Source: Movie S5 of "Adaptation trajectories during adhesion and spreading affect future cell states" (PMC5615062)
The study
The authors seed human mesenchymal stem cells (hMSCs) on polyacrylamide gels coated with collagen or fibrin, or on collagen or fibrin hydrogels, and follow the cells over 24 h: shape, gel deformation, gene expression and later behaviour.

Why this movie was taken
It is one of three bead displacement movies (collagen-coated polyacrylamide, collagen gel, fibrin gel) made to compare substrate deformation. This one is the collagen-coated polyacrylamide gel, probably the stiff one (about 23 kPa); the movie's own caption does not give the stiffness. Left: fluorescent beads mixed into the gel as position markers. Coloured marks are drawn over the beads in later frames, apparently tracking marks; their colour code is not explained. Right: transmitted-light view with a cell, apparently the same field. One image every 10 min; printed clock 00:00 to 11:30 (h:min). Imaging began about 20 min after seeding, with cells attached. No scale bar.

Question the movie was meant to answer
Do the beads in the gel move while the cell is on it, and if so when, where and how far, and how does this relate to the cell's shape?

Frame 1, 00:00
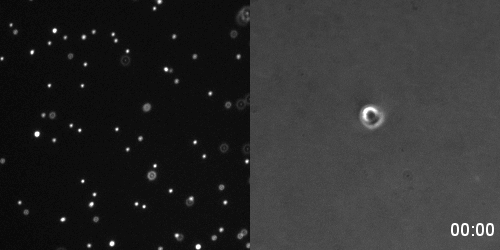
A single human mesenchymal stem cell has just landed on an elastic polyacrylamide gel and has not yet begun to spread. It is compact and round, with a bright phase rim showing that it still stands tall, and no lamellipodium or filopodia can be resolved around it. About 20 minutes after seeding, it is probably held by early integrin contacts with the collagen coating, although adhesions are not labelled here.

In spreading cells generally, bound integrins trigger actin polymerisation that pushes the edge outward, while myosin II pulls the actin network inward. Adhesions pass that pull to the substrate and tend to mature where it resists. Polyacrylamide is a covalently crosslinked, nearly elastic mesh that cells cannot digest or reel in as they can fibres, so on a gel this stiff (probably about 23 kPa) any deformation should be small, close to the cell and largely reversible.

The embedded beads report that deformation: those in the gel beneath and around the cell should shift if it pulls. Many are sharp and others form diffuse rings, so they lie at different depths, and the sharp ones, near the focal plane, can be followed best. One frame cannot reveal displacement; these positions are the starting reference, though not a proven force-free state, since the cell is already attached.

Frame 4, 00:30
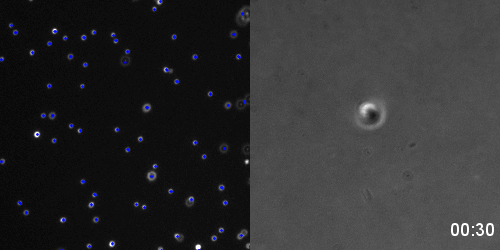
The stem cell is starting to settle and spread, with no measurable deformation of the gel yet. It changes little in the first 10 minutes. Over the next 20 its outline widens by roughly a quarter, its bright phase rim dims and a faint skirt appears around a darker centre, as expected of a body losing height. The in-focus beads stay equally sharp, so a focus change is unlikely to explain this. The cell stays round and does not travel, so it has not chosen an axis.

Probably new integrin–collagen contacts are letting actin push the margin out nearly evenly, drawing on folded surface membrane, before large adhesions and stress fibres exist.

Beads beside the cell shift no more than distant ones; the whole field moves together by less than half a pixel, which is drift. The tracking marks look alike on near and far beads. Any traction is therefore too weak to resolve against this probably stiff gel, but it need not be zero.

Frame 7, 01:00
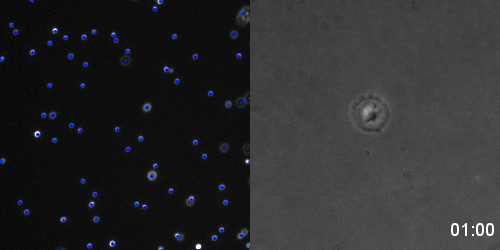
The stem cell has moved into active spreading, trading height for contact area, still without pulling the gel measurably. By 00:40 its smooth dome has become rough, with small bulges at the margin. By 00:50 a low skirt surrounds the raised body, briefly angular in outline, and by 01:00 it is a nearly round ring with a dark, scalloped rim. The cell is about 30% wider than at 00:30, so it covers roughly 1.7 times the area, and its centre stays put.

The near-even advance suggests actin polymerising all around the margin, with new integrin contacts holding each gain. The scallops are probably ruffles where the edge lifts or stalls, though small blebs could look similar. One short point has appeared on the rim, too little to call polarity.

If the two views are aligned, the advancing margin now overlies one bead, yet that bead shows only the field's drift of about a pixel, with no inward shift. Early spreading therefore does not require resolvable gel deformation, although small tractions could go undetected.

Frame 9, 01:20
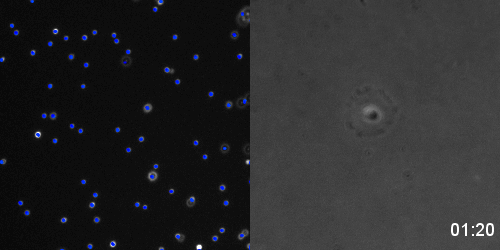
The stem cell is now flattening into a thin, nearly circular sheet around a small central mound, still without measurably pulling the gel. By 01:10 the rough body has become a smooth dome with a faint apron, and by 01:20 the apron has pushed out further. The cell is again about 30% wider than at 01:00, or roughly 1.7 times the area.

The apron is almost as grey as bare gel, as expected of a very thin lamella, while the mound probably holds the nucleus and most organelles. Its rim is broken into dark arcs on several sides, probably ruffles where actin-driven protrusion lifts or folds back. The short point seen earlier has gone, so it was not lasting polarity.

If the views are aligned, one bead lies beneath the lamella and another at its edge. Both move about a pixel with the whole field, and neither moves toward the cell centre, so spreading still outpaces any resolvable contraction of the gel.

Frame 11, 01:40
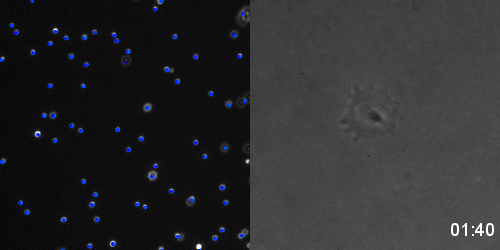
The stem cell's spreading is slowing as its smooth circular edge gives way to a toothed one, and the gel still shows no resolvable pull. The cell gains only about 10% in width over these 20 minutes, against about 30% over the previous 20. The central mound loses most of its bright halo and becomes a dark, oblong patch, consistent with the body flattening further. Nearby specks also change from rings to dots, so a small focus shift may contribute.

The margin is scalloped by 01:30, and by 01:40 it bears short projections, most prominent on the side away from the mound, which now sits off-centre. Probably the edge is advancing where adhesions hold and stalling or retracting between them. Actin bundles or ruffles could also make these teeth, and this slight asymmetry is not yet polarity.

If the views are aligned, the beads beneath the lamella and at its edge move about a pixel in the same direction as distant beads, so this is drift rather than traction.

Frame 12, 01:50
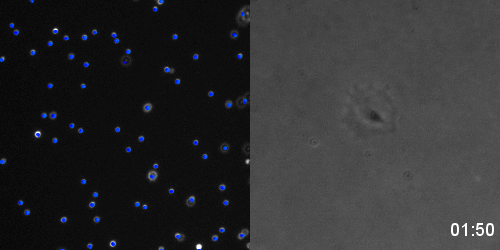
The stem cell has stopped gaining area over these 10 minutes, and its margin is reorganising rather than advancing. It spans about the same width as at 01:40, but the teeth have mostly faded. On the side nearest the mound, the edge now looks straighter and ends in a faint corner. Nearby specks turn from dots back to rings, so a focus shift may account for some of the lost teeth.

If the change is real, the short projections were probably transient ruffles or actin bundles that the lamella absorbed or withdrew. A straight edge meeting a corner is what tension between anchored points tends to produce, but one faint corner does not establish contractility or polarity. The dark central patch stays off-centre and oblong, so the thick part of the body has hardly moved.

If the views are aligned, the beads beneath the lamella and beside its edge hold their positions, as do distant ones. Any tension in the cell is therefore still too weak to deform this gel resolvably.

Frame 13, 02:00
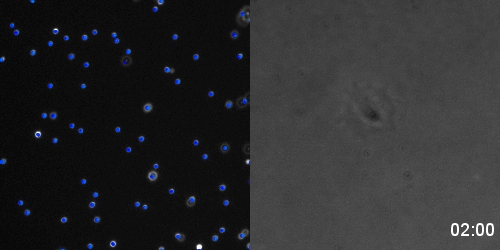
The stem cell stays well spread and shows no clear gain in area, while its thick central body may be starting to line up along one axis. The dark patch is softer, with pale flanks extending from it across the lamella, away from the corner seen at 01:50. Tension along an early actin axis, or simple redistribution of cytoplasm around the nucleus, could produce this. It is only tentative, because the patch itself has not become more elongated.

The thin margin has almost merged with the gel background. The rest of the view keeps its contrast and the beads stay about as sharp, so the margin may really have become flatter or smoother, although a slight focus shift could still hide so thin an edge. Neither its fading nor the weaker corner can be read as retraction. The dark patch shifts by only a few pixels, less than a tenth of the cell's width, so the cell has not clearly migrated.

If the views are aligned, beads beneath and beside the cell move no more than distant ones. Any alignment of the body therefore comes without resolvable traction on the gel.

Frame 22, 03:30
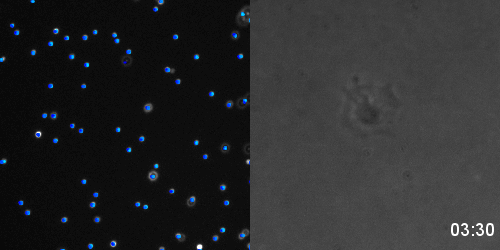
The stem cell is now remodelling its margin, repeatedly extending and losing points without settling on an axis. By 02:20 its edge is ragged, and on the side nearest the mound it draws into a shallow concave arc ending in a dark corner. That corner lasts through 03:00, then fades by 03:20, while dark-tipped projections come and go along the opposite side. A focus change alone is unlikely to explain this, since the corner stayed clear at 02:40 with specks similarly defocused.

Arcs between corners probably reflect actomyosin tension between longer-lived adhesions, with the points marking protrusions that failed to stabilise. The central patch becomes broader, rounder and paler, probably as the nuclear region flattens further, so the alignment suggested at 02:00 did not last.

If the views are aligned, beads beneath and beside the cell share the field's roughly one-pixel drift, and the tracking marks change alike on near and far beads. Edge tension therefore still produces no resolvable gel deformation.

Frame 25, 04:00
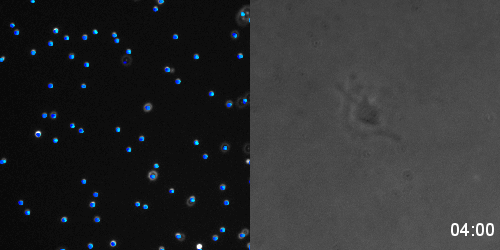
The stem cell is switching from a broad, ragged disc to an elongated shape with two opposed processes, the strongest sign of polarity so far. A narrow arm appears beside the central mound within the first 10 minutes, lying along the concave edge seen at 02:20–03:00 and ending where its dark corner had been. Its tip then holds nearly still while the arm darkens and thickens, and a thinner process lengthens on the opposite side. Meanwhile the ragged lamella between them, on the flank where projections kept coming and going, fades, and the mound becomes darker and more angular.

Probably adhesions at the two ends persist while actomyosin draws in the flank, gathering cytoplasm into the arms and mound. The reuse of the old edge and corner, and a faint line there at 03:30, favour an arm that thickened along margin already anchored, although new protrusion into the same place is possible. Low contrast makes the lost area uncertain.

If the views are aligned, one bead lies close to the new arm, yet it moves only about a pixel with the field. The cell therefore changes shape without resolvable gel deformation.

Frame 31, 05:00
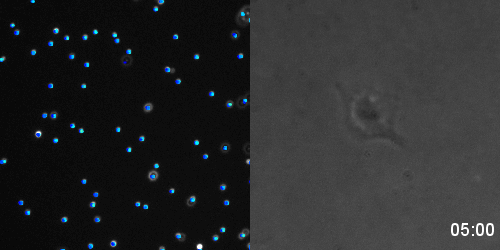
The stem cell's two processes are becoming unequal, so its polarity is turning from two-ended to lopsided, though not yet into migration. The process farther from the mound first darkens and swells at its tip by 04:20. It then loses that knob and fades to a faint strand whose end stays in place. The opposite arm thickens, reaches slightly farther and by 05:00 has broadened into a wedge merging with the body. Meanwhile the mound becomes rounder, with a clearer halo.

Probably actin growth and cytoplasm now favour the wedge, while the strand stays anchored by older adhesions as it thins. A focus change could exaggerate the fading, but not the wedge's new shape. Faint ragged marks persist on the flank between the processes, so the lamella described as fading at 04:00 may have thinned rather than fully withdrawn.

If the views are aligned, one bead now lies under the wedge and another under the body, yet neither shifts relative to distant beads. The remodelling still leaves this gel without resolvable deformation.

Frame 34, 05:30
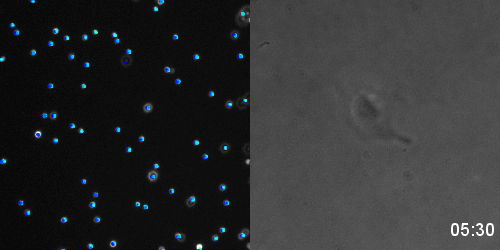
The stem cell is remodelling its wedge into a slender, knob-tipped process while its opposite strand fades, so the lopsided polarity continues without migration. The strand briefly darkens and regains its tip knob at 05:10, in the same place as before, then becomes almost invisible by 05:30. Its earlier fading was therefore not a steady loss; the end probably stayed anchored while cytoplasm or membrane gathered there and dispersed, or the tip lifted. Between 05:10 and 05:20 the wedge narrows and its dark tip moves slightly outward, then advances little more.

Probably an adhesion holds this tip while tension draws in the flanks, with modest actin growth pushing it ahead. The dark central region becomes more oblong, pointing roughly toward this process, perhaps reflecting tension along the new axis, although falling contrast blurs its margin.

If the views are aligned, beads beneath the wedge's base and the body share the field's drift of about a pixel or less. The narrowing therefore leaves no resolvable inward pull on the gel; no bead lies right at the tip to test it there.

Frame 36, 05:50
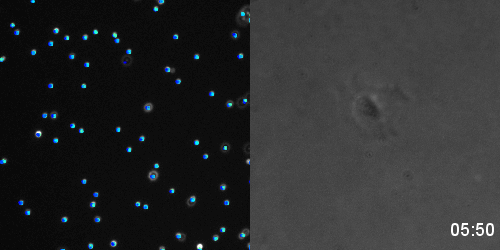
The stem cell is giving up its dominant process and becoming active at other margins, so the lopsided polarity was temporary. By 05:40 the process has lost its dark knob and become a short, pointed wedge; by 05:50 only a ragged patch remains near the body. Meanwhile faint marks on a neighbouring flank at 05:40 become a darker lobe, with a smaller projection farther around the cell. The central body stays in place.

Probably the tip adhesion weakened and actomyosin drew the process in, while actin assembly resumed elsewhere. The lobe could be new protrusion or a ruffle on thin lamella that was already present. A very thin remnant of the process could persist unseen, but nearby specks change too little for focus alone to explain this.

If the views are aligned, beads near the lost process and the new lobe share the field's drift of about a pixel. The gel shows no resolvable recoil as the process shortens, so any traction it exerted was probably small, though no bead lay at its tip.

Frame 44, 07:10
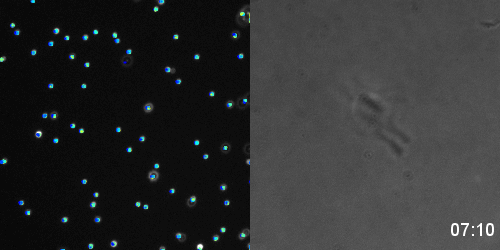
The stem cell has taken up an axis again: it loses its side protrusions and gathers its material into two nearly parallel processes on one side. The lobe from 05:50 reaches out by 06:00 but is fading by 06:20, so it was transient. From 06:10 a thin process darkens at the far end of the body, close to where the old strand's knob had been at 05:10, while the opposite flank forms scalloped points. Between 06:40 and 07:00 two of these points lengthen modestly, thicken and darken, and the thin process fades; little changes afterwards. The dark central patch has lengthened along the same axis without clearly travelling.

Probably adhesions anchor these tips while actin growth and cytoplasm feed them and actomyosin clears the lamella between. The thin process may have refilled a strand that was still anchored. Tension along this axis could also elongate the central region.

If the views are aligned, a bead beside the processes and another just beyond their tips share the field's roughly one-pixel drift, a better test near tips than before. Polarity therefore returns without resolvable gel deformation. A dark object, possibly part of another cell, has entered the field's corner.

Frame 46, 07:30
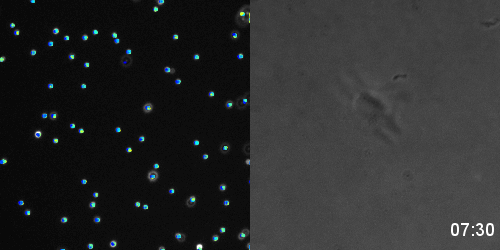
The stem cell is withdrawing the paired processes that gave it an axis at 07:10, so this polarity is also proving temporary. Both tips shorten toward the body through 07:20 and 07:30, while nearby specks stay put. One process fades to a faint streak, and the other becomes a broader wedge joined to the body. The dark central patch keeps its place and its long axis, so the cell is not following its processes.

Probably the tip adhesions are releasing or slipping while actomyosin reels the processes in and returns cytoplasm to the body. At 07:30 a dark, curved mark appears beyond another flank, with faint smudges between it and the body. It could be a ruffle on lamella too thin to see, or drifting debris; one frame cannot decide.

If the views are aligned, beads beside and beyond the shortening processes share the field's drift of about a pixel, with no resolvable pull or recoil. Any force at these tips was therefore probably small relative to the gel's stiffness.

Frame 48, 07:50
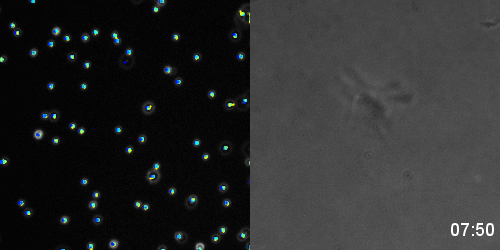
The stem cell is swinging its protrusive activity to a neighbouring flank, replacing the paired processes it is withdrawing. By 07:40 the curved mark is gone and a dark lobe has appeared where the faint smudges lay, nearer the body. By 07:50 the lobe is a longer, dark-tipped process with a smaller one beside it, while the old wedge shrinks to a faint streak. A pale-edged strand on the roughly opposite side also becomes clearer, but a focus shift, which nearly doubles the width of the beads at 07:50, may exaggerate it.

Probably actin growth and cytoplasm now favour the new arms as the old adhesions let go. The curved mark could have been a brief ruffle on thin lamella or passing debris. The central body holds its place, so this is reorientation without migration.

If the views are aligned, the bead closest to the new arms is a defocused ring and so a weak test. It shows no clear pull, and its longer tracking mark is not evidence of traction, because defocused beads far from the cell show the same. Sharper beads farther from these arms move only with the field.

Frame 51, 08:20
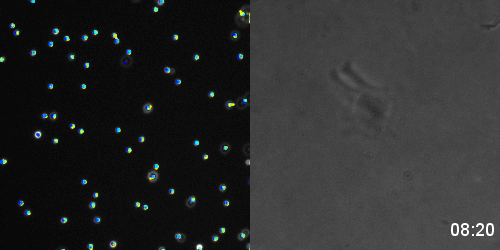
The stem cell moves its main protrusive axis again, letting go of the arms that appeared at 07:50 and building up the strand on the roughly opposite side. At 08:00 the longer arm pales and shortens while the smaller one beside it briefly darkens into a knob; by 08:10 both are only a faint trace, while the strand darkens, thickens and gains a dark tip. By 08:20 a second dark-tipped line runs beside it, so these are either two parallel processes or the thick edges of one broader arm. The beads came back into focus by 08:00, but focus alone would not fade one side while building the other, so the strand was real.

The strand gains more thickness than length, so probably its tip was already anchored and cytoplasm and actin flowed in as the rival arms' adhesions released. Faint ragged marks on another flank suggest thin lamella there. The body stays in place.

If the views are aligned, two beads lie close to the new tips, the best test yet of pulling there, and both share the field's roughly one-pixel drift.

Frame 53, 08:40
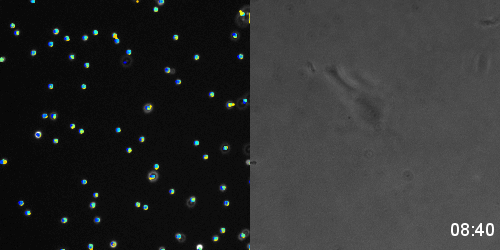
The stem cell is concentrating its axis into one main arm on the side it favoured at 08:20, and its body is lining up behind that arm. By 08:30 one of the two dark lines has thickened. By 08:40 it runs continuously into the central patch and its tip lies slightly farther out, while its partner has faded to a faint streak. The patch stays oblong along much the same line without clearly travelling. Faint ragged marks persist on the opposite flank and at the end facing away from the arm, so thin lamella probably still reaches out there.

Probably actin growth and cytoplasm now feed the surviving arm while adhesions under its partner release. If the lines were the edges of one broad arm, retraction of one edge would look the same. A small dark mark beyond the tip at 08:40 could be a ruffle on unseen lamella, but other specks come and go far from the cell, so debris is possible.

If the views are aligned, beads beside the arm and near its tip hold position like distant ones, so this narrowing and alignment cause no resolvable gel deformation.

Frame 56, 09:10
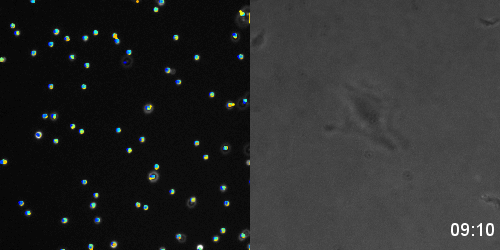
The stem cell has reversed its axis: it gives up the arm that dominated at 08:40 and builds new processes from the opposite end of the body and an adjoining flank. By 08:50 the old arm is thinner and shorter; by 09:00 only faint streaks remain. A knob-tipped process has by then appeared on the flank, and faint lines at the opposite end darken by 09:10 into a thick arm with a paler strand beside it. The central patch stays oblong and in place, so the axis outlasts the arm while its leading end switches.

Probably the old tip adhesions released and actomyosin withdrew that arm, while actin and cytoplasm filled sites where thin lamella already reached. The faint lines preceding the new arm support this, but fresh protrusion is possible.

If the views are aligned, beads lie right beside the knob and close to the new arm's tip, yet they share the field's roughly one-pixel drift. Even the rapid withdrawal leaves no resolvable gel recoil.

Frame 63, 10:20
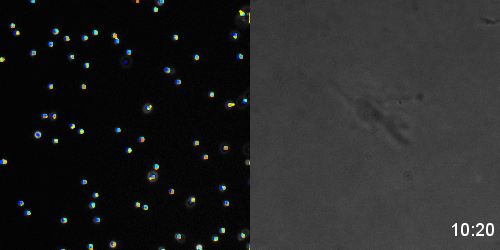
The stem cell now keeps its long axis instead of reversing it again, becoming spindle-shaped with processes at both ends and a side branch. The knob-tipped flank process is lost by 09:20. The paler strand beside the main arm then darkens, broadens and reaches farther out by 09:40, and by 10:00 it is the only arm at that end, the first having disappeared. It slims by 10:10 and shortens slightly by 10:20, with a small fork. Meanwhile a thin tail lengthens from the opposite end, and a side branch present from 09:30 lengthens until 10:10; at 10:20 a rounder dark knob lies near the farthest point it had reached, joined to the branch only faintly if at all.

Probably adhesions at opposite ends now hold tension along one actin axis, while actomyosin clears competing lamella and cytoplasm fills the surviving arm. If the paired arms were edges of one sheet, the sheet has narrowed. The body has not clearly travelled.

If the views are aligned, beads beside the arm and right at the tail's tip share the field's one- to two-pixel drift, and their tracking marks change like those on distant beads. Stable elongation still brings no resolvable gel deformation.

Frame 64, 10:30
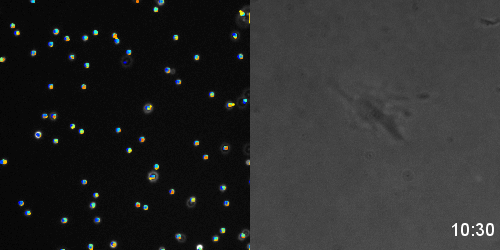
The stem cell keeps its long axis but starts to draw in its main arm, while the flank beside it becomes more active. The arm's tip pulls back toward the body by roughly a fifth of the arm's length and the arm becomes a tapered wedge, continuing the slight shortening seen by 10:20. The opposite tail holds its place, and the body has not clearly travelled. On the flank, a second dark-tipped projection appears between the side branch and the arm, near where the small fork was. The dark knob beyond the side branch stretches lengthwise, but a clear gap now separates it from the branch.

Probably adhesions at the arm's tip are slipping or releasing under actomyosin tension. The second projection could be new growth, or the fork swinging round on thin lamella. The separated knob could be a fragment left behind as the branch withdrew, a ruffle on lamella too thin to see, or debris, so it is not good evidence of protrusion.

If the views are aligned, beads near the arm, the tail's tip and the side branches share the field's drift of about a pixel or less, so this shortening brings no resolvable recoil.

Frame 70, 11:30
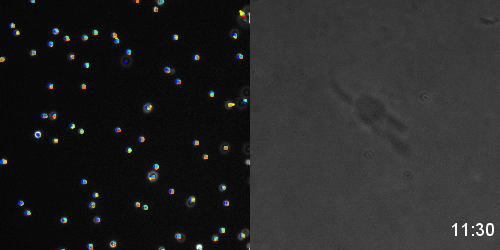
The stem cell rebuilds both ends along the same axis while its central body rounds up, ending with one tail and two parallel arms. The old arm shortens further by 10:40, when the outer side branch is fading and the inner one has lengthened; both are faint by 11:00. A dark curved band crosses the arm's front at 10:50 and is gone by 11:00, probably a ruffle at a lamella's edge. A knob-tipped process then lengthens beside it, its end fanning by 11:20, while the neighbouring faint strand darkens by 11:30. The tail broadens into a forked end by 11:00, becomes one thicker, longer process by 11:20, then pales slightly. The central patch changes from clearly oblong to nearly round and grows modestly.

Probably actin growth and cytoplasm refill lamella that old adhesions still anchor, while the body stays in place. Its rounding could mean less tension along the axis, or simply the withdrawn arm's contents returning. A ring-like speck persists where the knob lay at 10:30, so that knob was probably debris or a detached fragment.

If the views are aligned, beads beside the tail and arms share the field's drift of about a pixel. Through the movie's last frame, repeated shape changes bring no resolvable gel deformation, though smaller tractions remain possible.

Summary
A stem cell attaches through integrins, pushes its edge outward with actin and pulls inward with myosin; adhesions pass that pull to the gel. None of these molecules is labelled, so their roles are inferred. The round cell at 00:00 begins settling by 00:30 and spreads almost evenly into a thin sheet, gaining little after 01:40. From 01:50 to 03:30 its margin becomes ragged, with corners and concave arcs, probably where adhesions resist tension. Around 04:00 it replaces the disc with opposed processes, one of them along an earlier edge. One end dominates at 05:30 but is withdrawn by 05:50. Processes then shift between flanks and ends: paired arms at 07:10, new arms at 07:50, the opposite side at 08:20 and a reversal by 09:10. From about 10:00 the long axis persists, although arms along it are still rebuilt and the central body rounds up by 11:30. The body stays within about an eighth of the early disc's width of where it landed. Throughout, the gel behaves as a support that does not visibly yield.

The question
The whole bead field drifts together, by up to about two pixels and about one by the end. With drift removed, in-focus beads under and beside the cell show no sustained movement toward it beyond about a tenth of a pixel, no more than the scatter of distant beads, whether during spreading (00:30–01:50), polarisation (04:00), arm withdrawal (05:50, 09:10) or final elongation (11:30). The best tests are beads near process tips at 07:10, 08:20, 09:10 and 10:20. In the companion collagen-gel movie, near beads move inward by about five pixels by 01:30, while that cell is still compact; in the fibrin-gel movie inward tracks become plain from about 04:30 to 06:30. A pull of that size would therefore have been seen here. Low traction during even spreading also fits fibroblasts (PMC2581916), and marrow stromal cells deform stiff polyacrylamide less than soft (PMC11444768). The answer is still partial: few beads lie beneath the cell, some are deep, view alignment is unproven, no scale is given and no cell-free reference exists. It cannot show that traction is absent, or whether stiffness, linear elasticity or lack of fibres is the cause.

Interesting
First, processes return to similar places: the 04:00 arm ends at the 02:40 corner, the final arms (11:30) lie on the side of the 05:30 process, and the tail near the 08:20 arms. Persistent adhesions or thin lamella could preserve an axis. I am fairly sure of the reuse, unsure of the cause. Paxillin and membrane imaging, or fresh collagen micropatterns, would test this.

Second, arms often appear as parallel pairs (07:10, 08:20, 09:10, 11:30). They could be separate processes or thickened edges of one sheet. The pairing is clear, its structure uncertain. Membrane-labelled TIRF or interference reflection would distinguish them.

Third, the cell remodels for hours without its body clearly travelling, so protrusion is uncoupled from migration. Ends may balance each other, or rear release may fail. I am confident for this one cell, but not that it is typical. Tracking many cells, cutting one arm by laser and mildly inhibiting myosin, with denser surface beads, would test the balance.

